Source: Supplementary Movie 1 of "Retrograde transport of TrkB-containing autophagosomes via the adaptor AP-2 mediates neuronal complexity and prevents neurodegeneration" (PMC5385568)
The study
The authors examine the adaptor protein complex AP-2, known for its role in clathrin-mediated endocytosis, in mouse neurons. They combine live imaging, biochemistry and conditional knockout to ask what AP-2 does in neurons.

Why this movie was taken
AP-2 in neurons had mostly been studied in fixed cells and tissue, so this is part of the basic description of AP-2 in living ones. It shows axons of control primary cortico-hippocampal neurons in culture, prepared from postnatal mice. The neurons express AP-2μ-mRFP, the μ subunit of AP-2 with a red fluorescent tag at an internal site that keeps it functional; brightness reports where tagged AP-2 is. Single greyscale panel, widefield microscope with a 40x oil objective and CCD camera, 37 °C. The file has 60 frames. The methods give one frame per second for 30 s for other markers (TrkB and LC3); whether this applies here is unsure. No clock, scale bar or label is printed, and the direction of the cell body is not marked.

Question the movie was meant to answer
How is AP-2 distributed along axons, and does it stay in place or change position over time, and if so how?

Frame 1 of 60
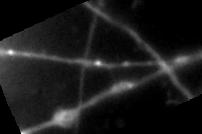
These axons hold AP-2 in at least two forms: a diffuse pool filling the shaft and a few concentrated spots. AP-2 is a four-subunit adaptor (α, β2, μ, σ) that cycles between cytosol and membrane. In its classical role it binds PI(4,5)P2 at the plasma membrane, and its μ and other subunits grip cargo and recruit clathrin, so that a pit forms and buds inward. A coat of this kind should stay roughly where it assembles and fade when it comes apart. AP-2 riding on a transported organelle would instead travel along the axon, where microtubules carry dynein cargo toward the soma and most kinesin cargo away from it. The movie can separate these behaviours.

At this moment the slender axon crossing the field carries two intense, compact AP-2μ-mRFP puncta and a dimmer one between the second and the axon crossing, all standing out from a continuous faint shaft signal. The neighbouring axon widens into two swellings, probably varicosities, with broader, uneven signal; part of that may simply be more cytoplasm, since widefield sums through thickness. The puncta could be clathrin-coated membrane, AP-2 on an internal organelle, or clusters of overexpressed protein. One frame cannot tell which, nor whether any is moving.

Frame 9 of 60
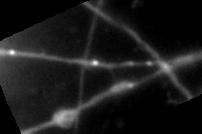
AP-2 in this axon is not simply anchored: puncta in the same shaft shift independently. The intense middle punctum holds its place at first, then from about frame 5 creeps away from the axon crossing, while its dimmer neighbour moves the other way, mostly in the last frame or so. Because they separate while the crossing and varicosities stay put, drift of the dish or axon cannot explain it. The other intense punctum barely moves. Short, halting steps in opposite directions suggest AP-2 on organelles pulled by microtubule motors, though local diffusion of a tethered cluster is not excluded.

Beyond the crossing, a broad AP-2 concentration runs toward it in frames 4–6 and disappears as AP-2 lights the slender axon's exit in frame 7. By frame 8 a compact punctum sits just outside, where only a faint spot lay before. AP-2 shifts step by step from one side of the crossing to the other, so a carrier probably came through rather than assembling on the spot, although the overlapping axons hide its path for a frame or so. Some AP-2 may have stopped inside, because a compact core brightens at the crossing by frame 9 while the axons around it do not. From about frame 5 a second AP-2 concentration enters at the field's edge and follows the same way.

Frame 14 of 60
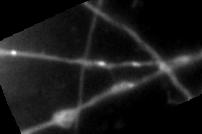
AP-2 is now clearly travelling along this axon, in both directions. The punctum that came through the crossing moves on in successive steps in one direction, fastest in the last two frames, and closes on its dimmer neighbour, which had edged toward the crossing and then nearly stalled. By frame 14 the two form one elongated spot. They may have fused or docked, or may simply be too close for widefield to separate.

The intense middle punctum stays put until about frame 11, then reverses its earlier course and moves toward the crossing. The varicosities stay in place, so the axon is not sliding. Sustained one-way travel by one punctum and pause-then-reversal by another weaken the tethered-diffusion reading and fit a carrier probably pulled by dynein and kinesin on microtubules; a plasma-membrane coated pit would not be expected to travel this way. The carrier's identity remains unknown. Beyond the crossing, the second AP-2 concentration tightens and creeps toward it, so it too is probably a carrier, while the core inside the crossing stays where it formed.

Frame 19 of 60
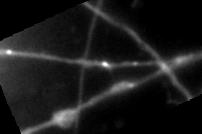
The travelling AP-2 carrier did not stay with its dimmer neighbour. The elongated spot was a temporary overlap, so this was not a lasting fusion. One punctum leaves, runs quickly away from the crossing along the shaft, and draws up beside the intense middle punctum by frame 17. There it slows, and by frame 19 the two appear as one brighter, elongated spot, which could be docking, fusion or again just unresolved proximity. A dimmer punctum remains almost fixed where the overlap was. The mover probably passed it, although the two could have exchanged roles while overlapped.

The middle punctum meanwhile inches toward the crossing. The far intense punctum, which had also been creeping that way, reverses: it turns back in frame 18 and takes a longer step away by frame 19. A fast run, a reversal and stationary AP-2 in the same shaft again fit probable motor-driven organelles that engage and release microtubules independently. Beyond the crossing, the AP-2 concentration moves closer by frame 16 and then halts as a compact spot with a diffuse tail, while the core in the crossing and the varicosities hold their signal.

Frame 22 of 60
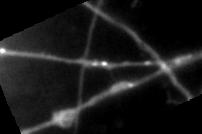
The travelling AP-2 carrier has probably passed the intense middle punctum rather than fused with it. Their joint spot holds together through frame 20, stretches away from the crossing in frame 21, and by frame 22 has resolved into two, with a dimmer punctum now on the far side of the intense one, which barely shifts. Fission of a fused or newly budded carrier, or exchanged roles, could look the same in widefield.

AP-2 now moves both ways in this shaft at once. The dim punctum left at the earlier overlap ends its pause after frame 20 and runs toward the crossing, while the far intense punctum keeps going the opposite way to the field's edge. Axon stretching or bulk flow would not leave the middle punctum in place between them, so separate motor-driven organelles remain likely. In the neighbouring axon, a compact AP-2 spot at one end of a varicosity stays put, so some AP-2 is held locally, perhaps at membrane or on a paused organelle.

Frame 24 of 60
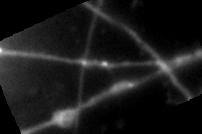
The travelling AP-2 carrier keeps going after its encounter with the intense middle punctum. The dimmer spot that separated from it continues away from the axon crossing, with a longer step and then a shorter one, and by frame 24 lies where a thin neighbouring process crosses the shaft. The middle punctum barely moves, so the two were not stably fused. This favours passing, though a carrier budding from the middle punctum would look similar.

The punctum running the other way reaches the crossing by frame 23 and is lost in its signal. It may have continued through or paused there. The far intense punctum is now cut off by the field's edge, still moving outward. Simultaneous outward and inward runs past a nearly fixed punctum again suggest independent motor-driven carriers.

At the far end beyond the crossing, new AP-2 signal appears at the field's edge, possibly an arriving carrier. The general softening in frame 24 looks like defocus, so the dimmer puncta need not mean AP-2 is dissociating.

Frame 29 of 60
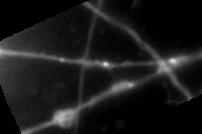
AP-2 enters this stretch on a new carrier. The edge signal suspected in frame 24 becomes a punctum that runs steadily toward the axon crossing, slightly faster between frames 27 and 28, and by frame 29 sits just short of it. It brightens as it runs, perhaps from better focus or added signal from the AP-2 patch it reaches. Diffuse signal still trails behind it, so it probably passes through the patch rather than gathering all of it up. Continuous translocation again favours a motor-driven organelle over a coat assembling and dissolving in place.

The earlier outward-bound carrier slows where the thin process crosses, then speeds up from frame 28, probably because its motors pause and re-engage. The far intense punctum leaves the field after frame 25, while the middle punctum and varicosity spot hold their places, so mobile and stationary AP-2 coexist. AP-2 at the crossing spreads slightly toward the varicose axon, but I cannot resolve whether the inward-bound carrier has exited there.

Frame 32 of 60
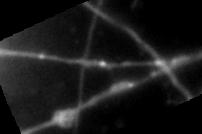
AP-2 keeps moving along this stretch on carriers that run and stall independently. The carrier nearing the axon crossing goes straight in: it blurs in frame 30, a bright punctum lies in the crossing by frame 31, and by frame 32 it has moved on by a step like its earlier ones. The positions line up as one unbroken run, so this is probably the same carrier. The AP-2 patch stays behind, supporting passage through it rather than wholesale pickup.

The outward-bound carrier runs fastest from frame 29 to 30, then slows and nearly stalls by frame 32. The middle punctum creeps the same way, far more slowly, so flow of the whole shaft is unlikely.

On the varicose axon, a dim punctum emerges from the crossing in frame 30 and edges toward the varicosities. It appears before the bright carrier arrives, so it is probably separate. The compact core that had sat in the crossing since about frame 9 is gone as this punctum leaves, so it is probably that AP-2 moving off after a stay of about 20 frames; the carrier lost there at frame 23 remains an alternative. The varicosity spot remains fixed.

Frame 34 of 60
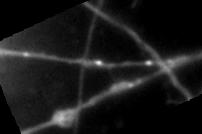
AP-2 carriers are leaving the axon crossing along both axons, so the crossing does not trap them. On the slender axon, the bright punctum exits by frame 33 and takes a shorter step by frame 34, leaving no comparable spot behind. This supports a single carrier passing through, although its path within the crossing stayed unresolved. It looks brighter by frame 34, more likely from better focus than from AP-2 recruitment in so short a time. Further out, the earlier carrier ends its near-stall and runs on, while the middle punctum creeps the same way, mostly in the last frame.

On the varicose axon, the dim punctum moves quickly, then slows beside the fixed spot at the varicosity's end. They remain just separable, so docking is not shown. All these movements now share a direction, but their unequal speeds and the fixed spot argue against bulk flow and fit separate motor-driven organelles. The diffuse AP-2 patch also edges toward the crossing, perhaps as slower-moving or merged material.

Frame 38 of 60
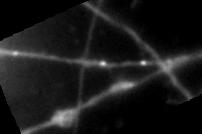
AP-2 carriers again move in opposite directions within one axon, because the intense middle punctum reverses. It creeps away from the axon crossing until about frame 36, turns back in frame 37, and takes a much longer step toward the crossing by frame 38. The carriers on either side keep moving outward and slow: the leading one steps less each frame, and the one that left the crossing almost halts. The shared direction seen at frame 34 was therefore temporary. The middle punctum probably sits on an organelle with opposing motors, or one that changes its microtubule engagement.

On the varicose axon, the arriving carrier closes on the fixed spot in frame 35, and by frame 36 the two form one brighter spot. By frame 38 the signal has lengthened into the varicosity, leaving a dimmer spot near the original position. This suggests the carrier is passing into the swelling, though brief fusion or AP-2 dispersal remains possible. Beyond the crossing, the slow AP-2 concentration has reached the crossing's rim as a small spot and halts there from about frame 35, while the signal in the crossing itself stays level.

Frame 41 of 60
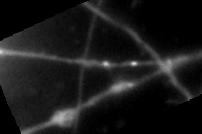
Two AP-2 carriers on the slender axon are now converging. The one that left the axon crossing resumes its outward run after nearly halting, with its longest step in the last frame, while the intense middle punctum creeps toward it and then stalls by frame 41. The gap shrinks by about a third, but they remain separate. The leading carrier also speeds up after frame 39 and reaches the field's edge, so its earlier slowing was a pause. Restarts at different moments beside a stalling neighbour fit organelles whose motors engage microtubules independently, though motors are not labelled here.

In the varicosity of the neighbouring axon, the elongated signal resolves by frame 39 into the fixed end spot and a second concentration, which shifts deeper and blurs into the swelling by frame 41. This strengthens passage over lasting fusion. Whether the carrier remains intact, loses focus or disperses its AP-2 there is unresolved. The fixed spot persists, so it probably marks a more stably held AP-2 pool.

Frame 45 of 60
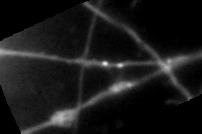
The AP-2 carrier that left the axon crossing keeps running outward and catches up on the intense middle punctum, which has little net movement. Its two roughly equal steps are followed by one about twice as long between frames 43 and 44, then a short one into frame 45. The gap falls by nearly half, but the puncta remain clearly separate, so there is no docking or fusion yet. The middle punctum only jitters back and forth, as expected if its organelle is paused, tethered or pulled by balanced motors. This unequal behaviour on the same shaft again fits independent engagement of probable microtubule motors.

The leading carrier leaves the field after frame 41. In the varicosity, the carrier that entered earlier can be followed to the opposite end, where it has come to a halt, so the swelling now holds two separate AP-2 puncta with the end spot still fixed. A compact AP-2 core also appears in the crossing in frames 44–45. The whole field sharpens then, but the core gains about a quarter in brightness while the axons around it gain about a seventh, so some AP-2 has probably collected there too.

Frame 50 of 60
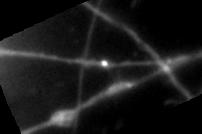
The travelling AP-2 carrier now catches the intense middle punctum, and the two become one round, brighter spot. The carrier barely gains on it into frame 46, because both step outward together. It then closes fast by frame 47 and more slowly by frame 48, while the middle punctum creeps outward. They form one elongated spot in frame 49 and a compact one in frame 50, close to where the middle punctum lay at frame 45, so the middle punctum probably moved back to meet the carrier.

The extra brightness is expected when two AP-2 pools overlap. Better focus is an unlikely cause, since the whole field softens in frame 49. Docking or fusion of two organelles is possible, but earlier overlaps in this axon resolved again, so passing on neighbouring microtubule tracks remains as likely.

In the varicosity, the end spot persists, while AP-2 at the opposite end blurs and edges out of the swelling from about frame 48, so that carrier is probably restarting. On a third axon, which runs across the other two at the crossing, a faint AP-2 spot enters from the field's edge around frame 48 and runs toward the crossing, in steps several times longer than the bright carriers now take. It is probably a smaller or less AP-2-rich cargo.

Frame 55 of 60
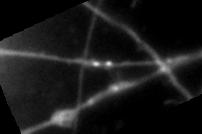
The two AP-2 carriers on the slender axon separate again, so their merged spot was not a lasting fusion. It stretches in frame 51 and resolves into two similarly bright puncta by frame 52. One edges toward the axon crossing and then stalls, while the other moves outward, with its longest step into frame 54. Passing, or transient docking and release, fits best. Their similar brightness hides which is which, and fission after a brief fusion remains possible.

On the varicose axon, both AP-2 puncta of the swelling are now on the move. The one at the far end leaves by frame 51 and runs toward the larger varicosity until frame 54, then halts. Its track continues that of the carrier that entered in frames 36–41, so the swelling probably delayed that carrier without trapping it. The long-fixed end spot moves in behind it in uneven steps, most clearly into frame 53. It was therefore probably a long-paused carrier rather than a fixed pool, restarted when motors engaged or a tether released.

On the third axon, the faint carrier runs on without a pause and reaches the crossing by frame 55, its steps at least three times those of the bright carrier moving outward. AP-2 thus rides cargo of very different speeds in neighbouring axons.

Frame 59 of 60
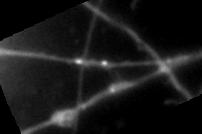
AP-2 carriers that had overlapped on the slender axon now separate decisively, so any docking was transient. The leading one runs away from the axon crossing, pauses partly in frame 58, then continues past the thin crossing process. The other barely moves until frame 57, then creeps the same way. Their gap roughly doubles while both stay compact and bright, so AP-2 remains concentrated on each carrier after they part, although earlier fusion and fission is not excluded.

On the varicose axon, the dim punctum had paused rather than stopped: it steps back in frame 56, reverses again in frame 57 and advances in fairly even steps to near the larger varicosity, looking fainter by frame 59, perhaps from defocus or AP-2 loss. The spot inside the smaller swelling nearly stalls after a short advance. Such a brief reversal beside a stalling neighbour fits opposing motors on an organelle better than bulk flow.

On the third axon, the faint carrier passes straight through the crossing in frames 56–57 and continues down the far side in shorter but steady steps. AP-2 puncta on the other two axons had lingered at this crossing, but this one does not, so the meeting of the axons is not itself a barrier to transport.

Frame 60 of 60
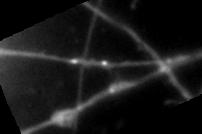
AP-2 carriers keep moving independently to the end of the movie. On the slender axon, the leading carrier takes another step away from the axon crossing while the other stays put, so their gap widens again. The running carrier is drawn out along the shaft and the stalled one is round, probably because the runner moves during the exposure. On the varicose axon, the dim punctum advances to the edge of the larger varicosity, so its AP-2 has not dispersed, while the spot in the smaller swelling barely shifts. On the third axon, the fast, faint carrier nears the field's edge.

Across the movie, AP-2 puncta change position by running, pausing and sometimes reversing, against a persistent diffuse axonal pool. Long tracks past stationary neighbours fit organelles pulled by microtubule motors better than plasma-membrane coated pits or bulk flow. Autophagosomes and amphisomes (autophagosomes fused with late endosomes) are candidates: amphisomes carrying LC3 travel along axons and stop at boutons (PMC6884526), AP-2 associates with the dynein partner dynactin in neurons (PMC11101406), and in another movie of this study an AP-2 punctum travels together with LC3. No organelle or motor marker tests this here, and the unmarked soma leaves anterograde and retrograde unassigned.

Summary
AP-2 is known as an endocytic adaptor that cycles between cytosol and membrane. These axons hold it as a diffuse pool plus compact puncta that run, pause and reverse. In frames 4–24 one carrier probably comes through the axon crossing and overlaps two slower puncta in turn, probably passing both, while in frames 20–23 a dimmer punctum runs the opposite way. From frame 24 a new carrier enters beyond the crossing and by frame 33 has probably come through in one unbroken run. It nearly halts around frame 38, restarts, merges optically with the intense middle punctum at frames 49–50, and the pair separates from frame 52. On the varicose axon, one carrier enters a varicosity around frames 36–41, waits at its far end and leaves by frame 51, and a long-stationary spot then moves in behind it. On a third axon, a faint carrier crosses the whole field in frames 48–60 without stopping. Independent movement between fixed landmarks fits organelles probably pulled by microtubule motors. The shaft pool persists throughout. The frame interval is unconfirmed (possibly one second), so I give no speeds.

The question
AP-2 is distributed as diffuse signal along the shaft, higher in varicosities, plus a few bright puncta. The puncta do not stay in place: they travel along the axon in both directions, in runs broken by pauses and sometimes reversals. The movie answers this part clearly. Frames 14–24 show a long run, frames 20–23 opposite movements in one axon, frames 36–38 a reversal, frames 48–60 a run without a stop and frames 52–60 two puncta parting. It answers only partly how they move: motor-driven organelles are likely, but neither motors nor organelles are labelled. Anterograde and retrograde cannot be assigned, some tracks blur at the crossing, and this is one small field.

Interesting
First, travelling carriers overlap the middle punctum twice (frames 17–22 and 49–52), and it wanders but remains in a short stretch until at least the second merger. This could be a local docking or exchange site, or mere passing. I am sure of the overlaps, unsure of contact. Photoconverting AP-2 on one carrier, with super-resolution imaging, would test exchange.

Second, AP-2 carriers wait at particular places. The varicosity's end spot holds for about 50 frames, another carrier waits about 10 frames at its opposite end, and an AP-2 core probably stays about 20 frames at the crossing before leaving along the varicose axon. In other work amphisomes stop preferentially at active presynaptic boutons (PMC6884526), so a presynaptic site is one possible cause; microtubule gaps or a tether are others. I am confident of the varicosity pauses, unsure of the cause. Labelling synaptotagmin, EB3 and actin, then perturbing them, would help.

Third, the faint carrier on the third axon covers about 11 pixels per frame on average, two to three times the average of the long-running carriers on the slender axon with their pauses. It may be a different organelle, or the same kind with more engaged motors. I am sure of the run, unsure of the cargo. Two-colour imaging with LC3 and endosome markers would separate these.

Fourth, most long runs share a direction on the slender and varicose axons, from beyond the crossing and away through it. This could reflect dynein-driven return to the soma, but the sample is tiny and confidence low. Microfluidic chambers that fix soma direction, with dynein inhibition, would test it.

